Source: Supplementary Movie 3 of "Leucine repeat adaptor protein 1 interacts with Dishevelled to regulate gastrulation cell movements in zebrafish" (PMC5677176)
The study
The authors made zebrafish carrying a mutation in lurap1, film cells in living gastrulating embryos, and test what Lurap1 does in gastrulation cell movements and in Wnt/planar cell polarity signalling.

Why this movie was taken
It is the wild-type reference for notochord cells, to be compared with maternal-zygotic lurap1 mutants filmed the same way. A live wild-type embryo at 90% epiboly, mounted in low-melting agarose, is imaged by differential interference contrast; there is no fluorescent marker. Single panel with blank white margins at left and right; anterior is at the top. Coloured dots were added to mark 20 randomly selected cells, and lines of the same colour trace their paths; the colours only tell cells apart and report nothing biological. Recording lasted 30 min; the methods give intervals of 15 or 30 s, and the file has 60 frames, so probably 30 s. No clock or scale bar is printed in the frames.

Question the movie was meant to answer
How do individual notochord cells move in a normal embryo at this stage, in which direction, how far and how regularly, and does this depend on their position along the anteroposterior axis?

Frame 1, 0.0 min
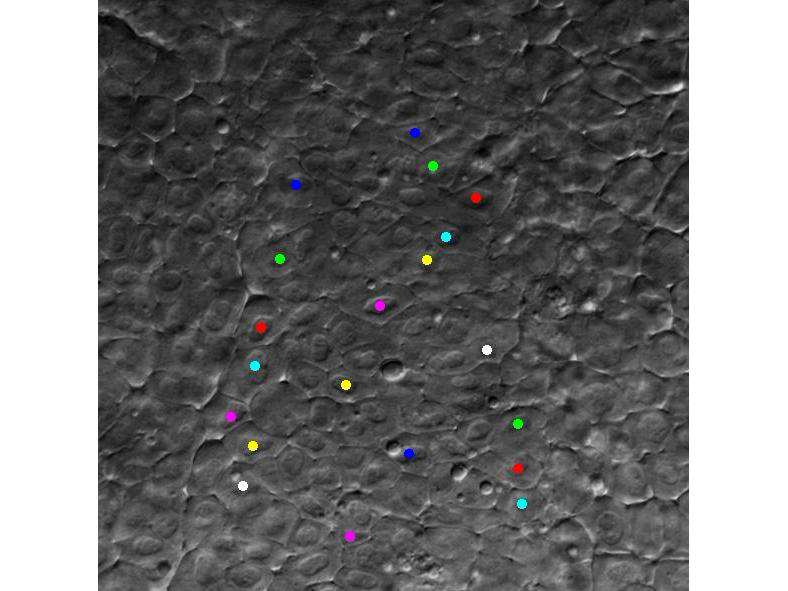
The cells filmed here are the axial mesoderm of a zebrafish late in gastrulation, condensing into the notochord between two fields of paraxial mesoderm. From other work, these cells drive convergence and extension: they elongate and align mediolaterally, wedge between their neighbours toward the midline, and so narrow the tissue while lengthening it along the head-tail axis. Wnt/PCP signalling orients this behaviour. Lurap1 is an adaptor known elsewhere to link the kinase MRCK to an unconventional myosin, so it could plausibly couple polarity to actomyosin. This wild-type embryo sets the normal baseline for direction, distance and regularity of cell movement.

At 90% epiboly the notochord already has partly defined flanks: a fairly continuous line of cell edges separates it from paraxial cells along one side, with a less complete one opposite. The domain is narrower toward the head and broader toward the tail, as expected if convergence is more advanced anteriorly. Several anterior and central cells, including one marked midline cell with tapered ends, are stretched across the axis, whereas many posterior cells look rounder, which suggests mediolateral polarization is less complete there. The 20 marked cells include both lateral and medial positions; with no tracks yet, their movement is still unknown.

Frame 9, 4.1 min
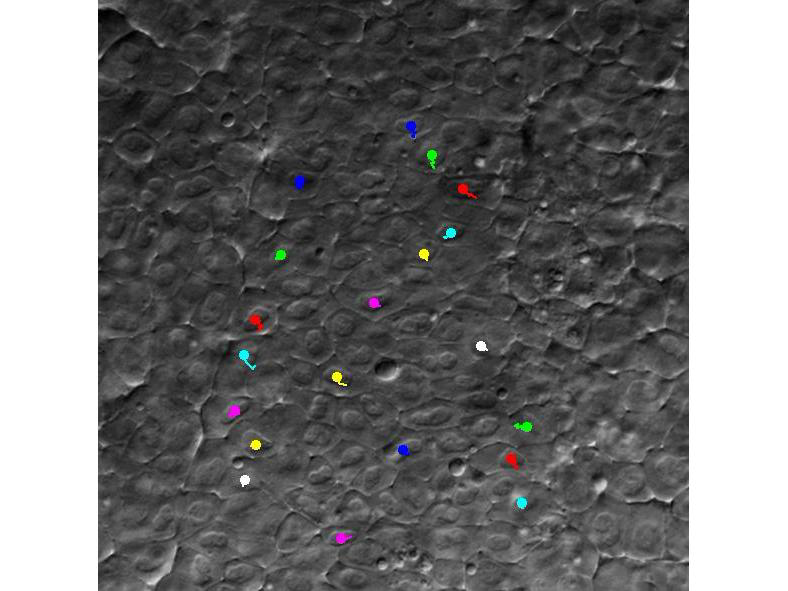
The notochord cells are shifting individually by less than a cell width, with no clear narrowing of the tissue yet. Most of the 20 marked cells drift slightly headward, which may combine axis extension with movement of the whole embryo. Their mediolateral shifts differ. On the flank with more marked cells (the first flank), two neighbours move outward and headward, toward the paraxial boundary. On the second flank an anterior cell takes one of the longest paths, inward and headward, as expected for convergence, while a posterior cell moves outward.

The rearmost pair on the second flank gives the first sign of intercalation. The two cells share an edge at the start; by about 2 min a third cell reaching out from the midline side lies between them, and by 4 min its nucleus does too, with the pair about a quarter farther apart along the axis. A focus shift may exaggerate this. Such wedging lengthens the axis locally, and the mixed directions suit a bipolar mode in which cells probably pull on neighbours at both ends.

No steady head-to-tail difference is evident. Several posterior cells now look elongated across the axis, weakening my earlier suggestion that polarization lags there.

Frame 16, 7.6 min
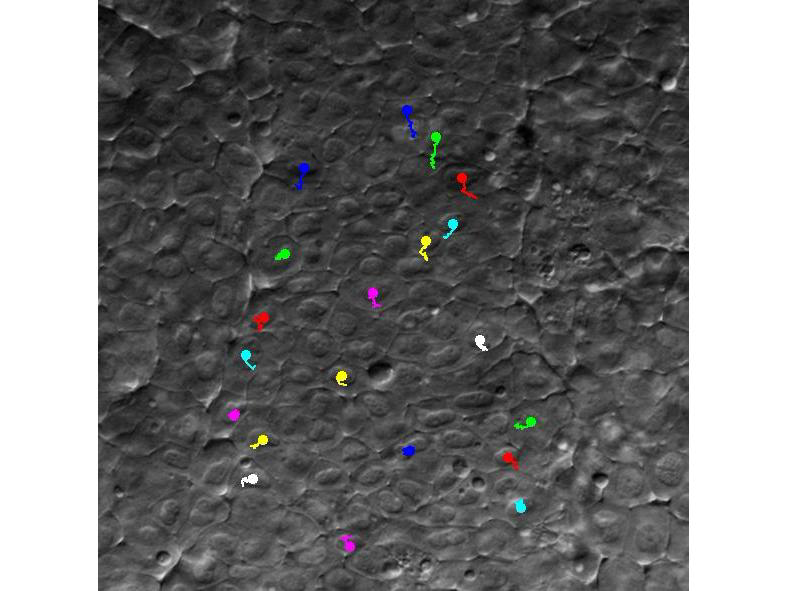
The axial mesoderm is now lengthening along the head-tail axis. Anterior cells, both flanking and central, advance headward in small steps; mid-level cells hardly change axial position, and a few posterior cells slip tailward, most clearly the rearmost marked one. Because the two ends separate, by about 5% in this interval, whole-embryo drift alone cannot explain the paths, and a head-to-tail difference absent at 4.1 min is emerging.

Convergence is weaker and uneven. Most first-flank cells shift inward, including the two that earlier moved toward the paraxial boundary and have since reversed or stalled. Midline cells move the same way at least as far, however, so much of this is a shared sideways displacement. Against that drift, several second-flank cells hold still or edge inward, and some facing pairs across the posterior tissue end a few percent closer. The reversal fits bipolar intercalation, with cells probably gripping neighbours at both ends and making net progress in bouts.

The third cell stays between the rearmost second-flank pair, which continue to separate, so that exchange is lasting. The second flank's anterior boundary looks clearer, but it is no sharper than at the start, so focus explains this as well as tension would.

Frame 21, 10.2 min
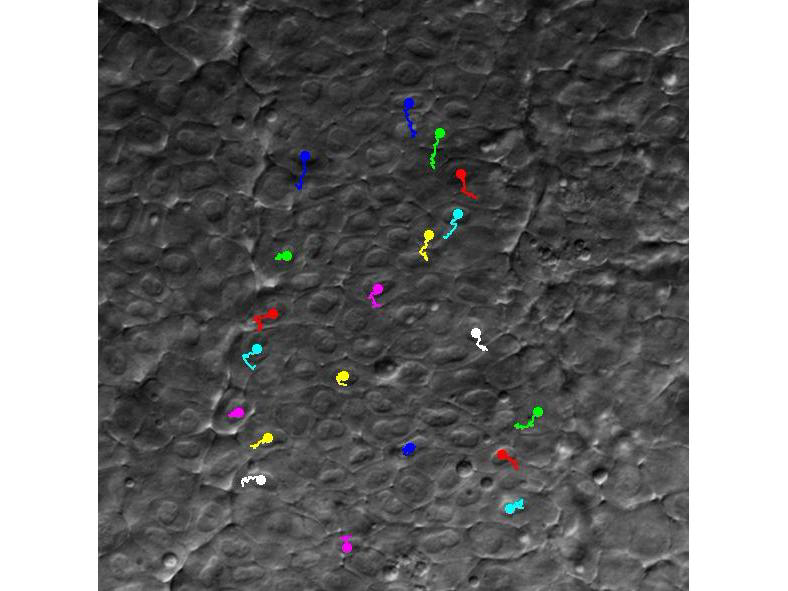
Convergence now comes from both flanks, mainly at mid and posterior levels. On the first flank, five mid-to-posterior marked cells step toward the midline, and the one that had stalled near the paraxial boundary has clearly reversed. On the second flank, three cells now move inward too, the most posterior one fastest, so common sideways drift cannot explain the pattern. Posterior cells near the midline barely move, as expected if they lie where the opposing movements meet.

One posterior second-flank cell still moves outward and headward, leaving the marked cell behind it. It may be intercalating toward the boundary, or being displaced by neighbours.

Most anterior cells keep advancing headward with little convergence, whereas the rearmost cell has almost stopped its tailward slip. Extension therefore continues, seen now mostly as headward advance. Posterior convergence probably helps drive it: two mid-level first-flank cells still touch, but the edge they share has shrunk to roughly half its earlier length as they move apart along the axis, as happens when neighbours are being separated. Focus drift obscures part of the posterior boundary, so its sharpening cannot be judged there.

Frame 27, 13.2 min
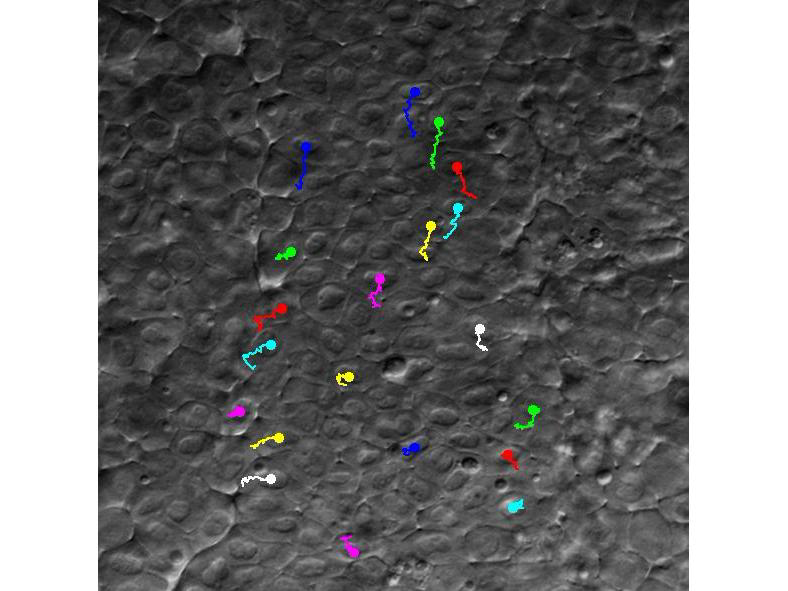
The notochord keeps lengthening, but its convergence looks lopsided. Anterior and upper-central cells again advance headward, most posterior cells hold their axial level, and the rearmost cell resumes its tailward slip late in the interval, so the two ends are separating again.

On the first flank, four mid-to-posterior cells make some of the largest inward steps, while their neighbour at the boundary barely moves. On the second flank, three cells step back outward. The cell that had been heading outward turns inward near the end.

Posterior midline cells now shift toward that second flank too, weakening my idea that they lie where opposing movements balance. Part of this is a shared sideways displacement: relative to those midline cells, the first flank still gains modestly, and the cell that turned inward gains most on the second. Taken over all the tracks, the tissue narrows by about 2%, so convergence continues beneath the drift.

A neighbour exchange is under way on the first flank. The edge shared by the fastest inward-moving cell and its stalled neighbour at the boundary shrinks almost to nothing, as an elongated medial cell pushes its outer end between them. This is mediolateral intercalation: the medial cell nears the boundary while the two flank cells are parted along the axis.

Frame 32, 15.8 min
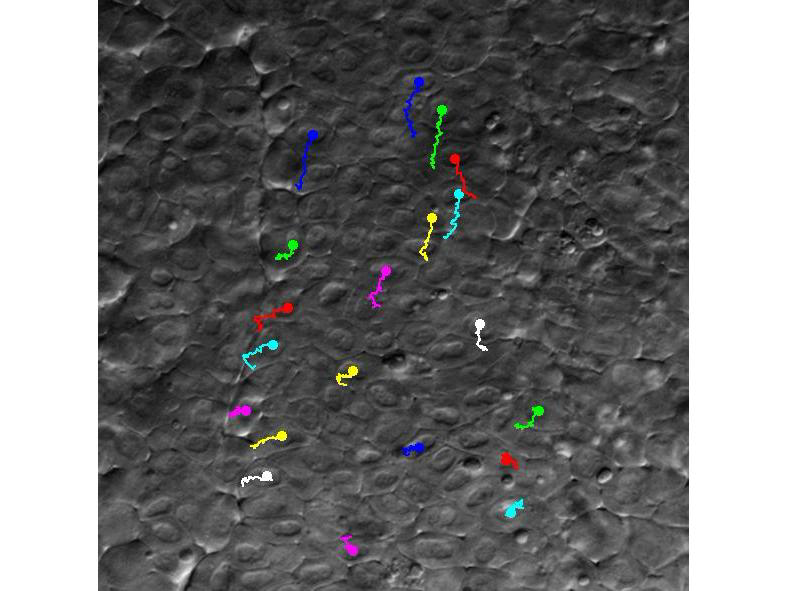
A medial cell completes its intercalation on the first flank. At about 14 min its outer end reaches the paraxial boundary, and the two flank cells that shared an edge there until about 13 min are now separated along the axis with this elongated cell between them. Contact with the boundary may hold it in place, as boundary cues promote mediolateral polarity in zebrafish axial mesoderm (PMC5882663), but no tension is reported here.

The notochord is still extending. All anterior cells advance headward, those just behind them somewhat less, and most posterior cells hold their axial level. Two rear cells on the second flank slip tailward, whereas the rearmost marked cell stops slipping. Along the midline the stretching is spread over front and middle levels, with most of it at middle levels and none between the two rearmost marked cells. The long anterior paths therefore mostly reflect cells carried by tissue lengthening behind them.

Convergence stays intermittent at the rear. The first-flank cell stalled at the boundary now steps inward, but its most posterior neighbour, which had made one of the largest inward advances, backs outward. Central cells shift sideways as much as most of that flank, so little narrowing occurs there. The two tailward-slipping second-flank cells gain slightly toward the midline, against that drift.

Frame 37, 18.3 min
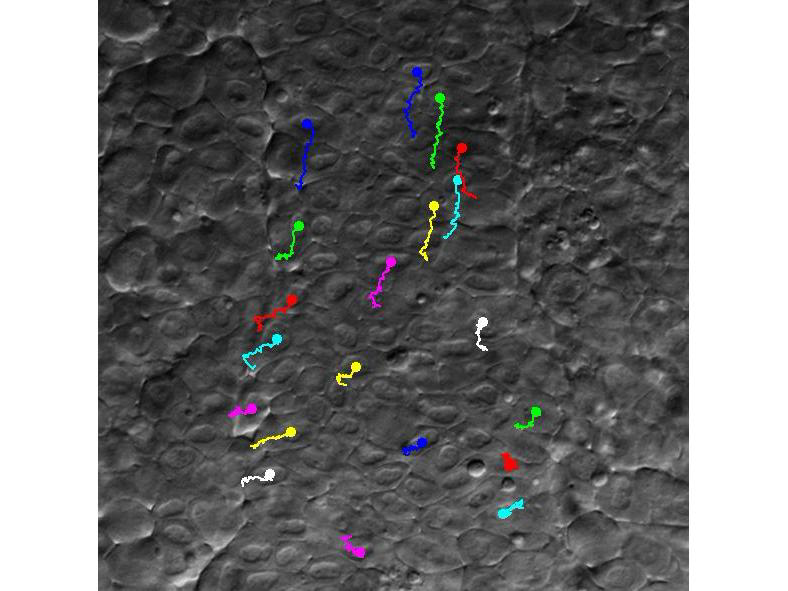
The notochord keeps extending, and posterior convergence again comes from both flanks. Anterior cells advance headward together, posterior cells move only slightly, and the rearmost cell slips tailward while edging toward the midline. First-flank posterior cells step inward, including, slightly, the one that had backed out. The most posterior marked cell on the second flank also moves inward, so marked cells on opposite flanks end closer together, which shared drift cannot produce. Farther forward, two flank cells move slightly outward, so extension there does not require local convergence.

The first flank's anterior boundary with the paraxial mesoderm, scalloped by bulging cells before, has become a straighter, more continuous line. Wild-type notochord boundaries are known to be straight and well defined in zebrafish gastrulae (PMC5882663); whether tension or rearranging edge cells straightens this one is not reported here, and focus may contribute.

One first-flank cell, which had moved mostly inward, turns headward in uneven steps and makes the longest advance of the interval, outpacing the cells ahead and behind. It is probably sliding along the boundary or being squeezed forward by intercalating neighbours. On the second flank, two posterior marked cells that shared an edge early on now have another cell's nucleus between them, apparently a cell wedged in from the lateral side.

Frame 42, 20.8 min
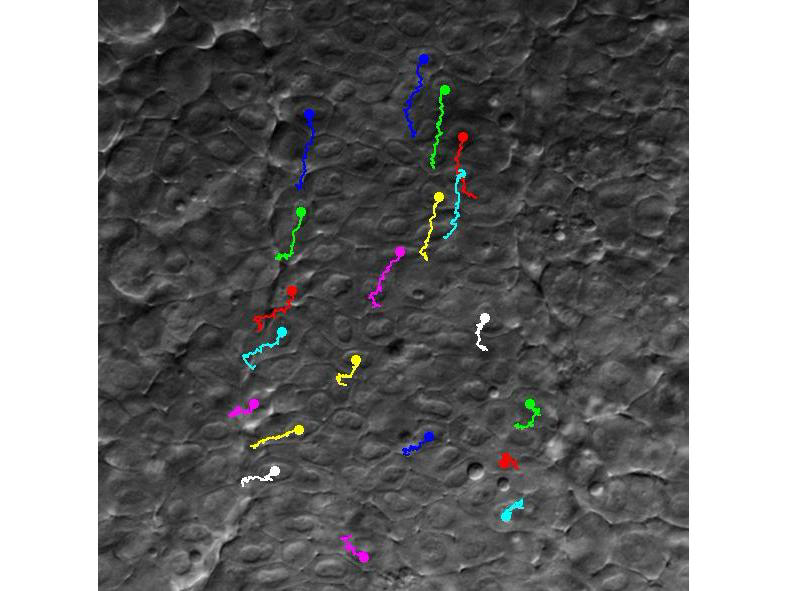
The notochord keeps extending, with the frontmost and rearmost marked cells ending about 4% farther apart. Headward advance is largest in most anterior cells, smaller at posterior levels, and reversed in the two rearmost cells, which slip tailward.

The first-flank cell that turned headward by 18.3 min again makes one of the longest advances, and its neighbour just behind now stops moving inward and turns headward too. The turn is therefore not one cell's peculiarity. Cells probably converge first and are then carried or squeezed forward as they reach the narrower part of the axis, though a sequence in two cells is only suggestive.

Posterior convergence continues modestly. Some first-flank cells step inward, but a posterior midline cell shifts about as far the same way. On the second flank, two cells go inward against that drift, one only late after hovering at its outer limit, while the rearmost cell there backs outward. Narrowing thus still comes from uneven individual bouts. The medial cell that had reached the first-flank boundary stays between the two cells it parted, so that exchange is stable.

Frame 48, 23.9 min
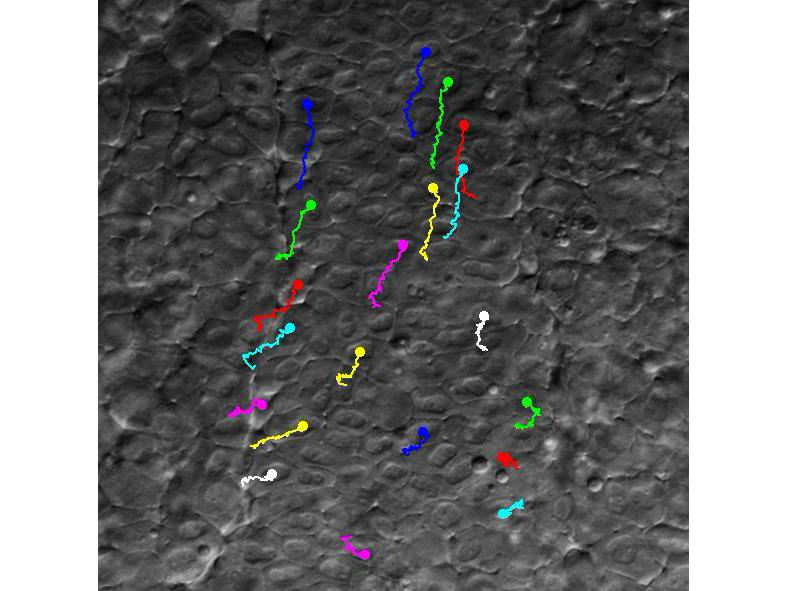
The notochord is converging from both flanks again while its front half keeps moving headward. Most first-flank cells at middle and posterior levels step inward, and the three posterior second-flank cells move slightly the other way. Most marked cells facing each other across this level end roughly 2–5% closer, so shared sideways drift cannot explain it. The most posterior first-flank cell again backs outward, so convergence remains intermittent.

The posterior midline cell reverses and moves toward the first flank, suggesting that medial cells also switch direction, as bipolar traction would allow.

Anterior cells advance unequally: one clearly outpaces the cell behind, widening their spacing. The two rearmost cells stop slipping tailward, so end-to-end lengthening is only about 1%, slower than in the last interval.

The two first-flank cells that had turned headward now combine headward and inward movement. This weakens my earlier converge-then-advance sequence; the two motions probably overlap as cells wedge together.

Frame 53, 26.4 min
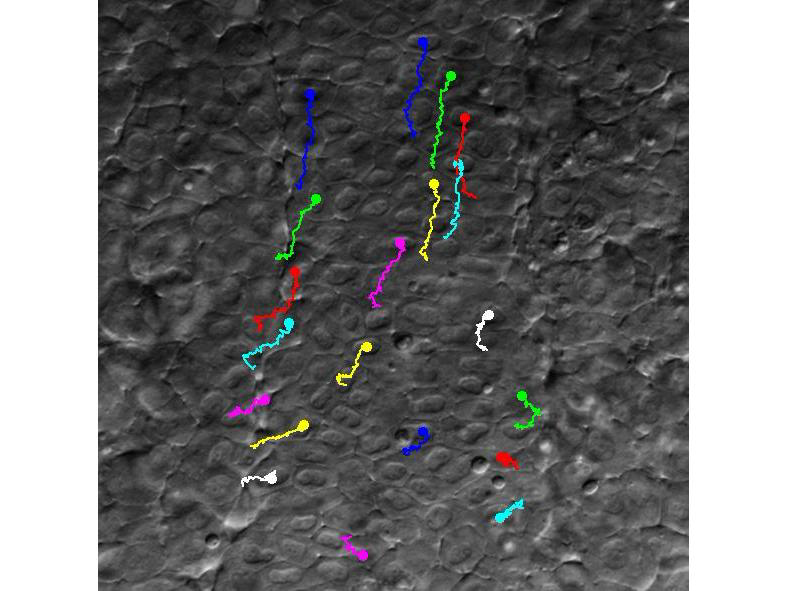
The notochord lengthens faster again: its frontmost and rearmost marked cells end about 2% farther apart. The ends diverge, with the frontmost cells moving headward while the last marked cell on each flank slips tailward and a posterior midline cell stays almost still. On the first flank, two posterior cells separate by roughly a tenth of their spacing along the axis, so some extension arises locally at the rear.

Convergence is modest. One posterior second-flank cell moves inward and headward while its neighbour stalls; farther forward, another moves slightly outward.

The two turned first-flank cells now differ. The leading one keeps moving obliquely, about as far inward as headward. The one behind it stops moving inward and makes the longest advance of the interval, mostly in the last minute, pulling away from the cell behind it and closing on the leader. Such a burst suggests local squeezing or sliding along the boundary. Because neighbours in the same file behave so differently, local contacts probably matter more for single steps than position along the axis does.

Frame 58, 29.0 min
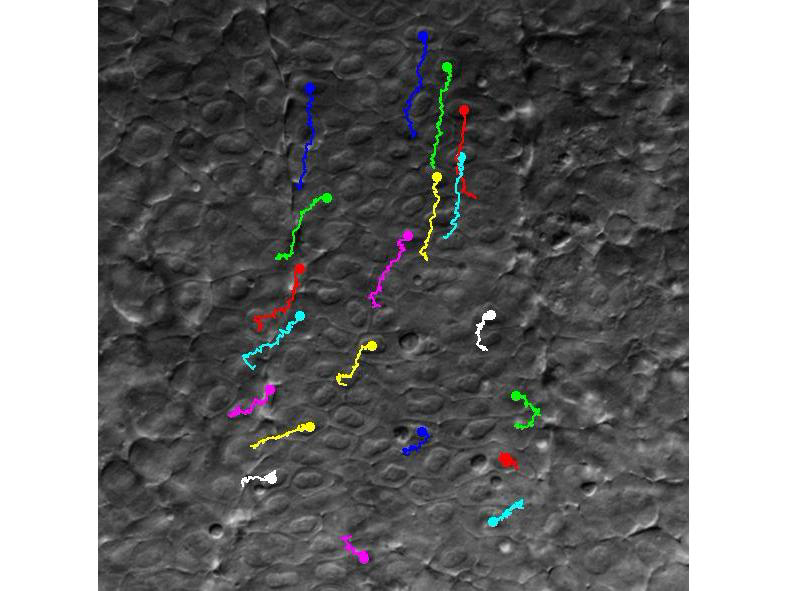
The notochord is again narrowing from both flanks while it lengthens. Most first-flank cells move inward and two posterior second-flank cells move the opposite way, while a posterior midline cell stays still, so most opposing marked cells end about 3–6% closer. The most posterior first-flank cell stalls and one second-flank cell backs outward, so convergence remains patchy.

Anterior cells continue headward and the rear cells slip slightly tailward, adding about 1.5% to the end-to-end distance. On the first flank, the posterior cell that had been parted from its front neighbour by the intercalating medial cell now moves more headward than inward, leaving its rear neighbour behind, which adds evidence for local extension there.

The leading turned cell switches to almost purely inward movement, and the cell behind it resumes some inward movement as well. Converge-then-advance is therefore not a fixed order.

Since the start, the frontmost and rearmost marked cells have separated by nearly 30%, while posterior flank pairs are roughly 15–25% closer. Irregular individual steps thus add up to convergence and extension, probably through the kind of mediolateral intercalation seen on both flanks.

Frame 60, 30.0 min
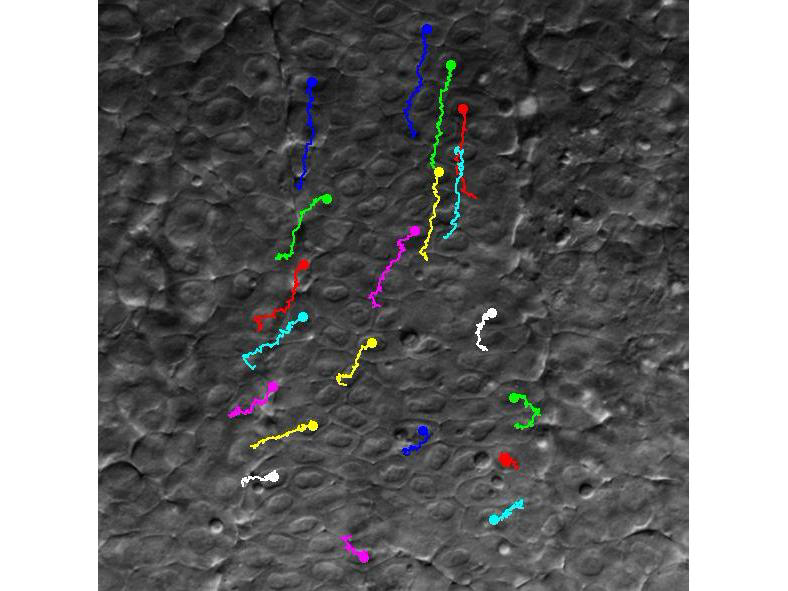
The notochord keeps extending and converging to the end of the recording. In this last minute the frontmost cells step headward while the rearmost stays put, separating the ends by just over 1%. First-flank cells mostly edge inward past a nearly still posterior midline cell, whereas the second flank contributes little. The leading turned cell stalls and the one behind closes on it again, consistent with uneven bouts of movement. The first flank's anterior boundary is a long, straight line; the second flank's is also clear now, though it has come and gone with focus.

Over 30 minutes, anterior paths are long, fairly straight and headward, first-flank mid-level paths run obliquely, and posterior paths are shorter, largely mediolateral or meandering. Posterior flank pairs end roughly 15–27% closer, and anterior pairs close to the two boundaries also draw together. Measured against a posterior midline cell, both flanks converge comparably, so one-sided spells were largely shared sideways displacement.

Wild-type cells thus combine irregular steps with consistent regional directions, and polarized intercalation contributes: a few cells wedge mediolaterally between neighbours and part them along the axis. These tracks alone do not reveal Lurap1's role.

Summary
The notochord narrows and lengthens because its cells converge toward the midline while spreading along the head-tail axis. In other work, mediolateral intercalation drives this in vertebrates, polarized by PCP and other signals (PMC5882663), and a few such events are visible here. On the second flank a cell wedges between two posterior neighbours by about 2 min. On the first flank, two cells share an edge that shrinks from the first minutes and is lost at about 13–14 min, as a medial cell pushes its outer end through to the paraxial boundary and parts them.

By 10.2 min anterior cells have moved headward, the rearmost tailward, and most posterior flank cells inward. The frontmost and rearmost marked cells are about 10% farther apart along the axis by then, 19% at 18.3 min, 25% at 23.9 min and 31% at 30.0 min, so extension is nearly steady. Individual cells stall, back out or reverse, yet a fit to 19 of the 20 tracks narrows almost as steadily, by 6%, 11%, 15% and 20% at the same times. Facing posterior pairs end about 15–27% closer.

Long anterior paths do not mean that the front stretches most. Spacing of anterior marked cells near the midline grew only about 13%, against roughly 40% farther back, so anterior cells are largely carried forward. The first flank's anterior boundary becomes straighter and more continuous, most clearly at 16–18 min.

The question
The movie answers this partly. Direction and dependence on axial position are clear in the tracks at 18.3, 23.9 and 30.0 min. Anterior cells move headward on fairly straight paths, roughly three cell diameters. Middle cells on the flank with more marked cells go obliquely headward and inward. Posterior cells travel shorter, more mediolateral or winding paths, and the two rearmost end tailward. Steps are irregular, but net directions are regionally consistent: headward displacement falls almost linearly from the front cells to the rear ones.

Absolute distance and speed are not available, because there is no scale bar and whole-embryo drift is uncorrected; separations between cells are more reliable. Twenty cells in one embryo cannot show normal variation, and the mutant comparison is absent.

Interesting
1. The medial cell that intercalates on the first flank reaches the boundary at about 14 min and is still there at 26.4 min, while the cells it parted stay apart. The boundary may capture and hold such cells. Confidence in the exchange is fairly high; in capture it is low, from one case. Membrane-labelled imaging of boundary contacts and myosin would test it.

2. Narrowing of about 20% and lengthening of about 31% nearly cancel: the same fit gives an in-plane area change of about +5% (resampling range −2 to +12%), so there is probably little net thickening. Confidence is moderate, because depth is unseen. Three-dimensional light-sheet segmentation could measure volume and thickness.

3. A posterior flank cell moved outward until about 11 min, hovered there until about 20 min, then turned back and ended slightly inside its starting position (10.2, 23.9 and 30.0 min). The reversal is certain; its cause is not. Bipolar traction, contact with the boundary or pushing by the cell that appeared just behind it could each explain it. Imaging protrusions and myosin in mosaically labelled cells, with and without Lurap1, would separate these.

